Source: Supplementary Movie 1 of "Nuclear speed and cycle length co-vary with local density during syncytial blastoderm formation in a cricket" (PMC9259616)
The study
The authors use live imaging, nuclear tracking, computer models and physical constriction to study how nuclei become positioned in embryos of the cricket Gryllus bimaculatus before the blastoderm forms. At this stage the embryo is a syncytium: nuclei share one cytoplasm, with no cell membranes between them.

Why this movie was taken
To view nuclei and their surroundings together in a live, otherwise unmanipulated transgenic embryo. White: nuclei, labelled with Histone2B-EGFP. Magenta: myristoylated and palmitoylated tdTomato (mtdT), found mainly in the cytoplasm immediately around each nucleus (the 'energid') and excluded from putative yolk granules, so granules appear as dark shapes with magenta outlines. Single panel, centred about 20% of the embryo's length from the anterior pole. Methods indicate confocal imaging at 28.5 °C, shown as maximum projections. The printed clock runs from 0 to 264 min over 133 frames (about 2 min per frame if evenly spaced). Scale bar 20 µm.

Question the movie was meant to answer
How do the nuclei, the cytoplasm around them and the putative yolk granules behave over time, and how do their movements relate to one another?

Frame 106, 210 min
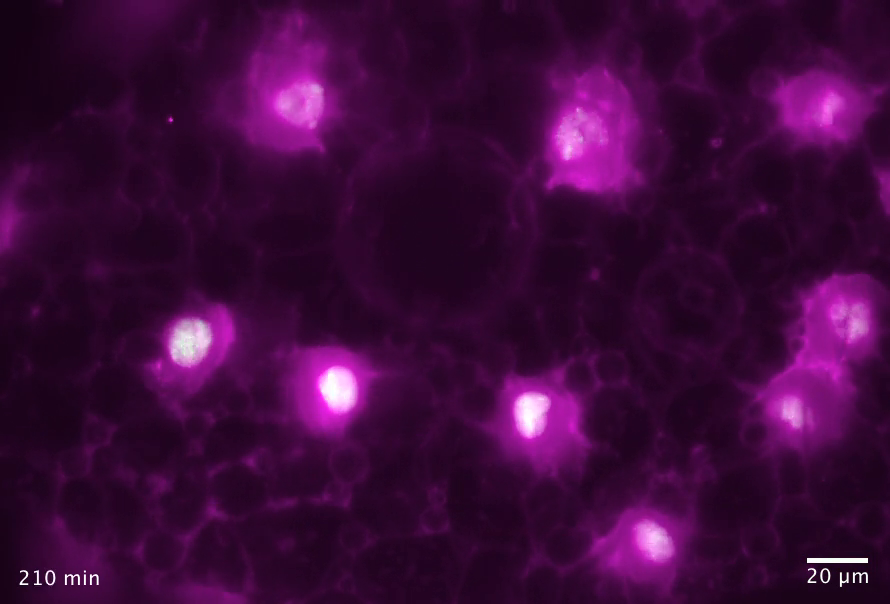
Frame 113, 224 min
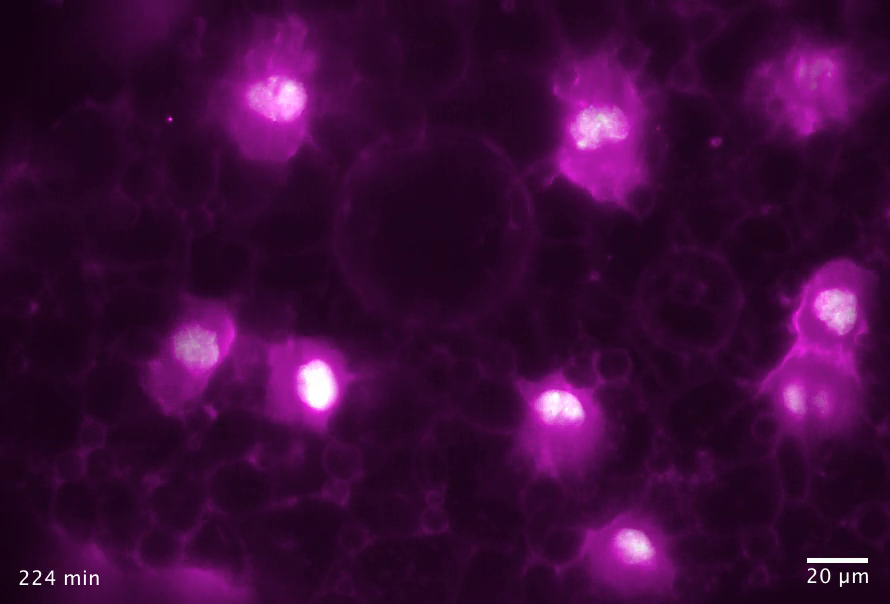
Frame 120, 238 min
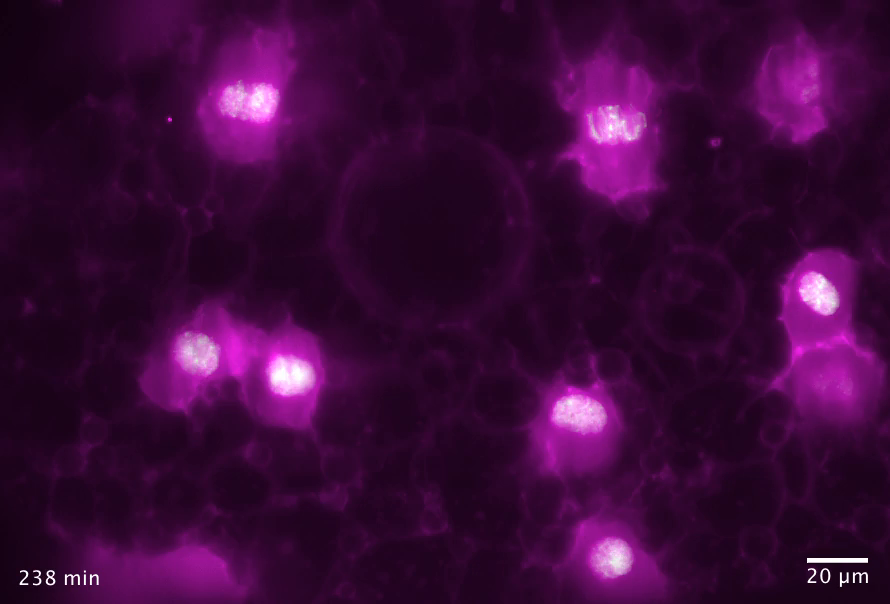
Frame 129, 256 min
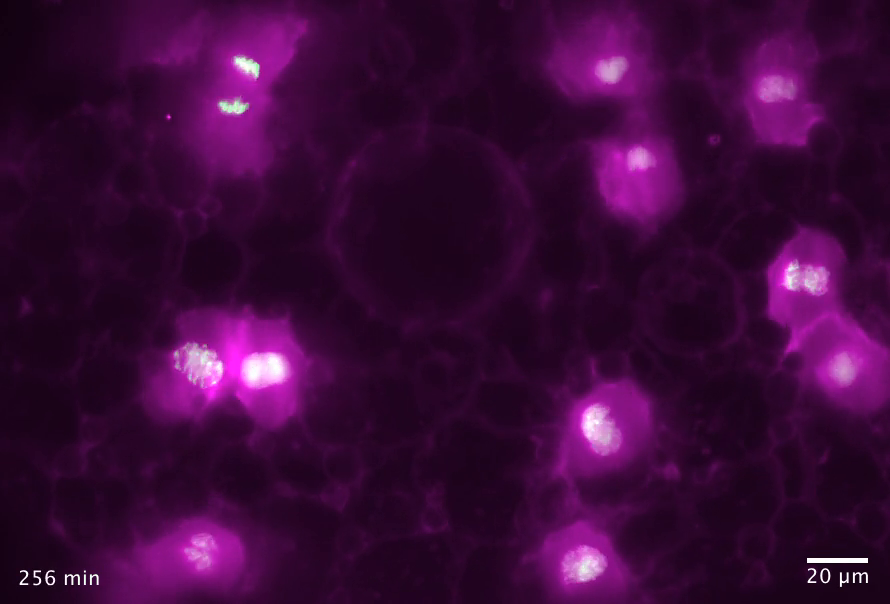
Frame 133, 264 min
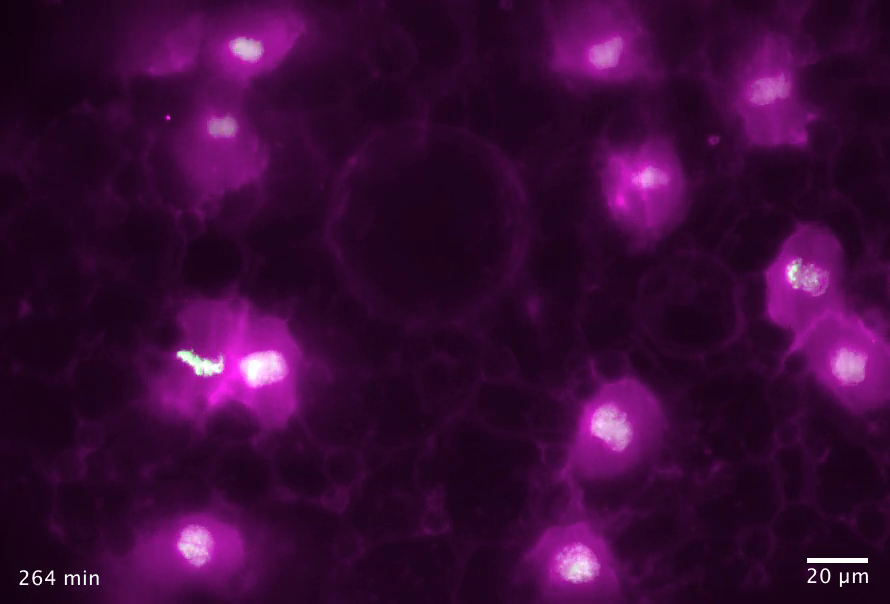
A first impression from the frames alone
A sharp mtdT boundary persists between touching energids. Seen: where these coats meet, mtdT is first a neck at about 210-224 min, then a thin bright line that lasts to 264 min and curves along the lower energid's edge. Nuclei stay roughly 30 µm apart. Established: this is a syncytium without cell membranes between nuclei, and mtdT is a lipid-anchored membrane probe. Inference: membrane vesicles or ER may collect where opposing asters meet, giving an energid boundary before blastoderm formation. The other contacting pair forms no such lasting line, so contacts may differ in kind.

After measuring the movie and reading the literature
Touching cricket energids keep a bright membrane-marker seam
In one cricket embryo whose nuclei still share a cytoplasm, two neighbouring nuclei's cytoplasmic coats stay in contact for about an hour with a thin line of membrane marker between them, and a second touching pair shows a broader band; whether the line separates anything is untested.

What cannot be tested comes first. The movie has no z-slices, exchange test or second marker, and comes from one embryo. The make-up of the line, and whether it separates anything, are unknown.

The cricket embryo is a syncytium here: each nucleus travels in its own coat of cytoplasm, the energid, and cellularisation comes later. At the right edge two energids meet by about 206 min and stay together to the end at 264 min. They are not sisters: the upper coat is in view before the lower nucleus is born.

The first reader's line is real. A ridge of membrane-anchored tomato lies between the nuclei in 30 of 30 frames, 1.22-1.39 times as bright as its flanks, narrowing from 5.7 to about 3 µm. It spans 82-100% of the interface, against ridges on 0-10% of rays on the coats' free sides. It is unsaturated, and frames are not repeated. The nuclei stay 31-35 µm apart.

Three results go against the stronger reading. The left-hand contact is not bare: it has a bright band from 236 to 264 min, broader and hazier. So 2 of 2 lasting non-sister contacts have a band, but only 1 of 2 a sharp line, and two kinds of contact are not shown. Second, bright rim patches occur away from the contact, although most free rim is no brighter than the body. Third, 2 of 5 separating sister pairs show a clear midline peak and one a weak one; these look like spindle-midzone bridges, but they show that a bright midline alone is not diagnostic.

The simplest account is that label-rich edges and the web between yolk granules are pressed into a seam. The image is a projection of 17 slices 2.5 µm apart, so the line may be one coat's edge overlying the other. Overlap alone cannot outshine both coats in a maximum projection, so some bright structure exists. The aster account is unsupported: microtubules are not imaged, and frog-extract contact zones are described as depleted of networks. An early plasma membrane remains possible; a locust paper whose title claims early cellularisation could not be read (reference).

The source paper uses the movie to exclude bulk flow. Figs 1 and 4, the movie description and the passages read in the text, supplement and review file do not mention such contacts. Separate nuclear domains are known in Drosophila, with bleaching evidence. What is new is a sighting: one sharp line and one broad band in one embryo.

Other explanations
1. Depth or projection effect, about 20%: one coat's bright edge seen where coats overlap in a 17-slice projection at 2.5 µm steps. FOR: the curve follows the lower coat's edge; the lower nucleus is blurred at frames 118-124; the second band is hazy. AGAINST: a maximum projection does not add layers, so overlap of two plain coats cannot outshine both; something bright must be there. Not testable without slices.
2. True early plasma membrane, about 12%. FOR: lipid-anchored probe, thin, lasting. AGAINST: the source puts cellularisation after syncytial blastoderm formation; no coat has a closed bright outline.
3. Membrane gathered where opposing asters meet (first reader), about 8%. FOR: line lies at 0.40-0.53 of the axis. AGAINST: microtubules not imaged; in frog extract contact zones are described as having lower F-actin, microtubule and ER density than aster interiors.
4. Seam against a yolk granule, about 3%. AGAINST: labelled coat lies on both sides of the ridge.
5. Saturation or repeated frames, under 2%: excluded.
6. Leftover sister midzone: excluded for this pair, which are not sisters.

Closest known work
Nearest opened: PMC5511145 (passages). Drosophila blastoderm: mitochondria do not pass between neighbouring 'syncytial cells'; ER and Golgi described as compartmentalised. Same: separate domains in a syncytium. Differs: cortical nuclei, tested by photobleaching and photoactivation, no marker line between migrating energids. Left as new: only the sighting of a lasting lipid-anchored marker line between two touching, migrating cricket energids; non-mixing is not shown here.
PMC4359736 (passages): Drosophila surface furrows around cortical nuclei; lipid-anchored marker and diffusion barrier. Differs: furrows come from the surface membrane.
PMC7759381 (passages): aster contact zones in frog extract. Differs: depleted, not enriched.
PMC8465277 (passages): review citing membrane-free cell-like compartments in frog extract. Differs: in vitro.
PMC13313101 (passages): ant cellularisation; its references list Ho et al. 1997, 'Cellularization in locust embryos occurs before blastoderm formation'. That paper was not found in the open collection and not read; it could make this ordinary.

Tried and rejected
Saturation and repeated frames: not the cause. Evenly bright rim: rejected, median free rim equals the body, although patches are bright. Second contact lacks a band: not upheld. Midline peak specific to non-sister contacts: not upheld, 2 of 5 sister pairs show a clear one and 1 a weak one. Brightness step across the line as a sign of a barrier: uninformative, flanks nearly equal. Green-threshold tracking of the lower nucleus failed at frames 117-124, so it was placed by eye and interpolated. Searches found no paper on this line.

